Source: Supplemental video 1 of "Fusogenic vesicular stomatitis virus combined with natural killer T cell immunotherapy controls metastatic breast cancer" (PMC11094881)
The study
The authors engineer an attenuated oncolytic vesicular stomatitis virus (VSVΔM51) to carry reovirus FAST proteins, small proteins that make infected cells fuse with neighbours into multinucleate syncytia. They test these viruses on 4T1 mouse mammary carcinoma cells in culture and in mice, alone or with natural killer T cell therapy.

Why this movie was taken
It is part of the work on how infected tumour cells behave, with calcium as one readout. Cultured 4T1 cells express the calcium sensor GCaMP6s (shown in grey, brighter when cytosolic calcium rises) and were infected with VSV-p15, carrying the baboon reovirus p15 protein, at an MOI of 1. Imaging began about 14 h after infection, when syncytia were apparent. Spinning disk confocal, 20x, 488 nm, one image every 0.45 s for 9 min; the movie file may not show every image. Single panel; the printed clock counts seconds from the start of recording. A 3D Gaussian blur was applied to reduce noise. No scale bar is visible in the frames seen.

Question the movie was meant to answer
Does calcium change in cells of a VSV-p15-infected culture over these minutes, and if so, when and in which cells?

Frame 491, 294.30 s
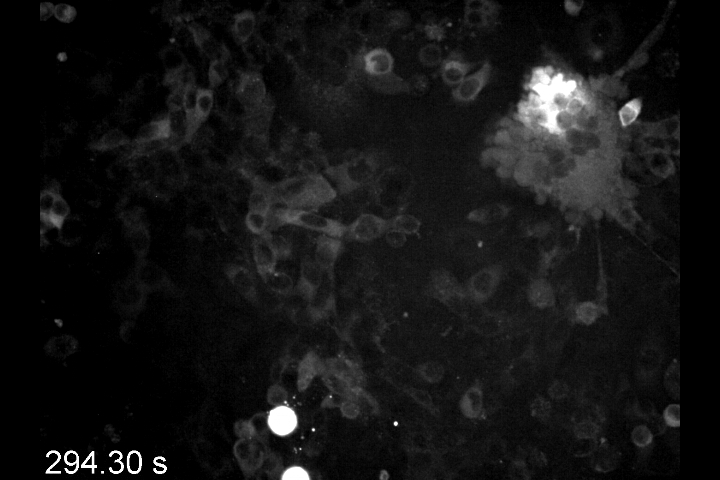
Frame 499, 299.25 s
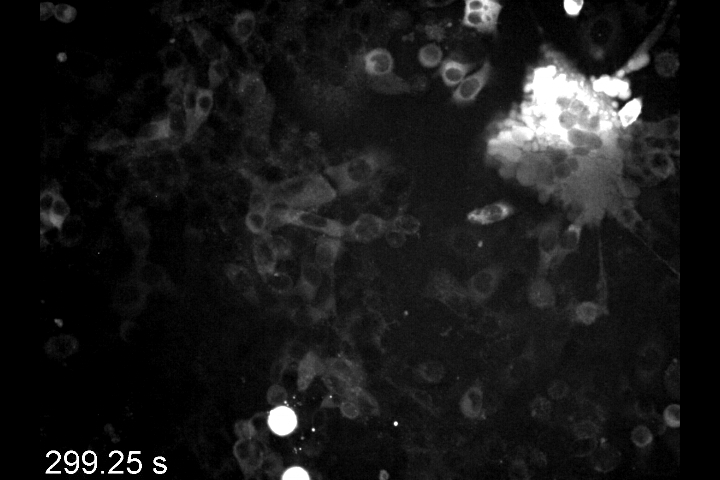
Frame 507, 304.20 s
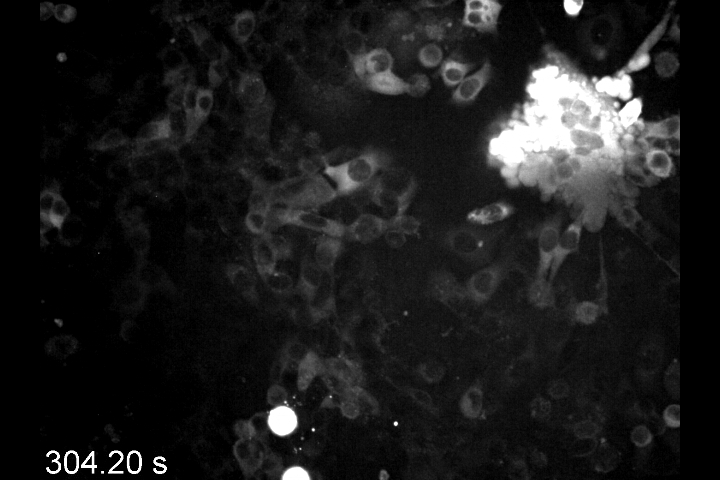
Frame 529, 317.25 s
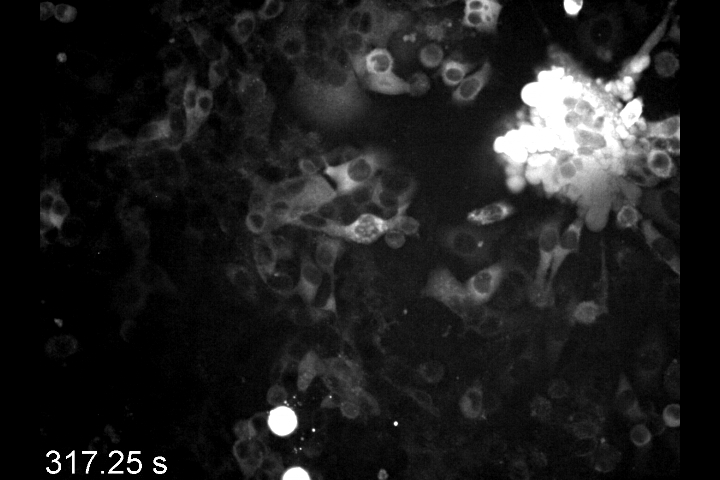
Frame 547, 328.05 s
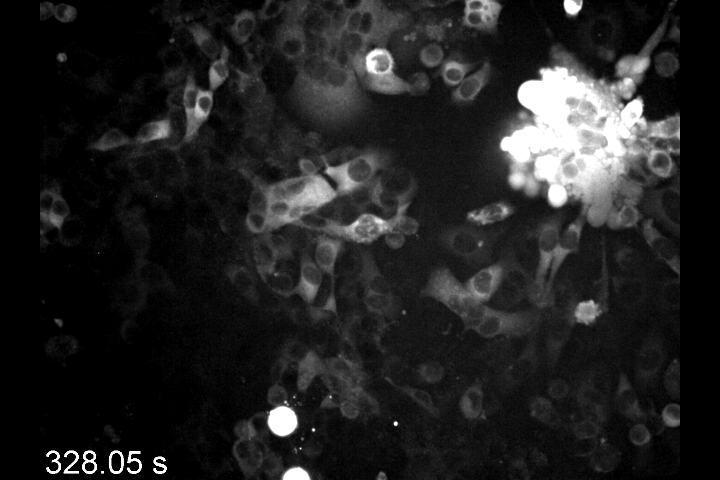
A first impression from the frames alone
One failing syncytium twice recruits surrounding separate cells into an outward calcium response, in nearly the same order. Seen: after the rise in the upper lobe at about 291 s, and again after the renewed climb from 424-447 s, GCaMP6s brightens first in cells near the syncytium, then across the gap, then in the far chain (about 320-328 s in the first round, 466-470 s in the second). Most responders recover between rounds and keep their shape. The background does not say that a syncytium broadcasts to its surroundings. Inference: a diffusing signal such as ATP or ADP, possibly relayed, would let a fusogenic virus alter many cells outside the syncytium before lysis. Infection state of the responders is unknown, and there is one syncytium and no control.

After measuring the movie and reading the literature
Dying fused cell twice sets off its neighbours
As one giant virus-fused tumour cell collapses, it is followed twice by a calcium rise that spreads outward for about 200 micrometres through surrounding cells in nearly the same order; the paper already shows both waves and suggests ADP as the messenger, which remains untested.

What carries the signal was not tested: there is no receptor block, nucleotide removal, flow or infection marker, and only one syncytium. What follows is the seen part first.

As the giant syncytium fails, calcium rises in surrounding cells twice. In round 1 the upper lobe brightens at about 291-294 s, near cells at 295-300 s, the near edge of the island across the gap at 301-302 s, and the far chain at 324-328 s. In round 2 the syncytium's body jumps at about 450-454 s and the chain answers at 465-469 s. Of 37 cells sampled where responses were visible, 35 responded in round 1 and 34 or 37 in round 2, depending on baseline; all 35 round-1 responders recovered in between. A blind search for the origin lands on the syncytium in both rounds. Delay grows with distance in all four sectors, and still does when adjacent cells are merged into 18 groups. The order repeats at rho 0.92, and at 0.73-0.75 after removing distance. An earlier local flash at 138-155 s recruited only 3 of 37, all close by. Glare would be simultaneous, and empty background stays flat.

Several measurements limit the story. Seven of 37 cells rose before the second jump, two of them across the gap, so round 2 has a slow beginning. It looks compressed relative to a near cell (28 of 30 delays shorter), but timed from the 424 s climb only 5 of 33 are shorter. I therefore do not claim a faster wave. Linear and quadratic arrival laws cannot be told apart, and the far-chain cells fire nearly together, so relay or coupling within groups is likely to help.

The best explanation is a diffusible agonist from the dying syncytium, plausibly ATP or ADP. Astrocyte waves carried by diffusing ATP likewise show amplitude that does not fall with distance, as here. In rotavirus infection ADP and P2Y1 do this job. Here it is inference.

The source paper already has the finding: Fig 3B labels both waves from this movie, Fig 3A shows both clusters beside a flat VSV-fluc control, and the text proposes ADP on neighbouring cells. Fig 1 and both supplementary figures show no calcium. My traces do not show 'decreasing amplitude' among separate responders, though the phrase may mean the drop from syncytium to neighbours. What remains is a conserved response order in one field, a small addition.

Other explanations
1. Gap-junction or cytoplasmic-bridge spread from the syncytium: fits fast spread within island and chain; against it, the gap is dark, though thin or non-expressing cells there cannot be excluded. About 0.13 as main carrier, about 0.5 as contributor within groups. Untested.
2. Mechanical pull from contraction: contraction precedes wave 1 by about a minute and round 2 follows retraction; many responders are not attached. About 0.05.
3. Glare, gain or focus change: delays of 3-35 s, flat background and cell-shaped rises speak against it. About 0.01. One region (x325, y100) is out of focus but was among the 37.
4. Independent bursts or a medium disturbance: quiet window 1/37 and an order that repeats around the syncytium speak against it. About 0.03.
5. The repeated order is only repeated distance: counted against by the partial correlation of 0.73-0.75 in 18 groups. Fixed differences in sensitivity or access, or a fixed path or flow, remain.
6. Flow carrying the agonist: cannot be excluded, since the syncytium sits near a corner and only part of the surroundings is seen.

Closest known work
Nearest: PMC11094881 (source; text and Figs 1, 3, Sup 1, 2 opened): same movie, both waves, a VSV-fluc control, and the ADP idea. Left as new: only the onset map, the shared order beyond distance, and the uncertain timing difference.
PMC7891116 (opened in full; commentary on Chang-Graham 2020): rotavirus-infected cells release ADP; P2Y1 on uninfected neighbours gives calcium waves; apyrase reduces and P2Y1 loss prevents them. Same logic, mechanism tested; no syncytium.
PMC10790754 (passages opened): rotavirus waves need host IP3R and aid spread; no syncytium.
PMC5640625 (passages opened): mechanically triggered astrocyte waves; distal part 9 um/s by passive ATP diffusion with amplitude independent of distance, proximal part faster through gap junctions. Here about 4-6 um/s, flat amplitude; carrier untested.
PMC12390950 (passages opened): both VSV-based viruses raise extracellular ATP at 24-48 h, peaks higher with fusogenic rVSV-NDV; no calcium waves in the passages read.
PMC2857883, PMC11740935 (abstracts only): ATP-dependent waves in cancer epithelial cells; NSP4 viroporin waves.

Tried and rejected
A plain claim that round 2 travels faster: withdrawn, because it depends on which rise is taken as the start. Diffusion chosen by fit quality: linear and quadratic not separable. Amplitude decay with distance: not found. Wider reach in round 2 from more tiles (516 v 404): not used, because baseline fell and windows differed. Peak ratio 1.17 and the half-widths in a check came from unequal windows; the peak ratio was corrected to 1.01 and the half-widths dropped. My earlier '37/37 recovered' included two round-1 non-responders; corrected to 35/35. Saturated dead-cell spots cannot serve as a gain control.

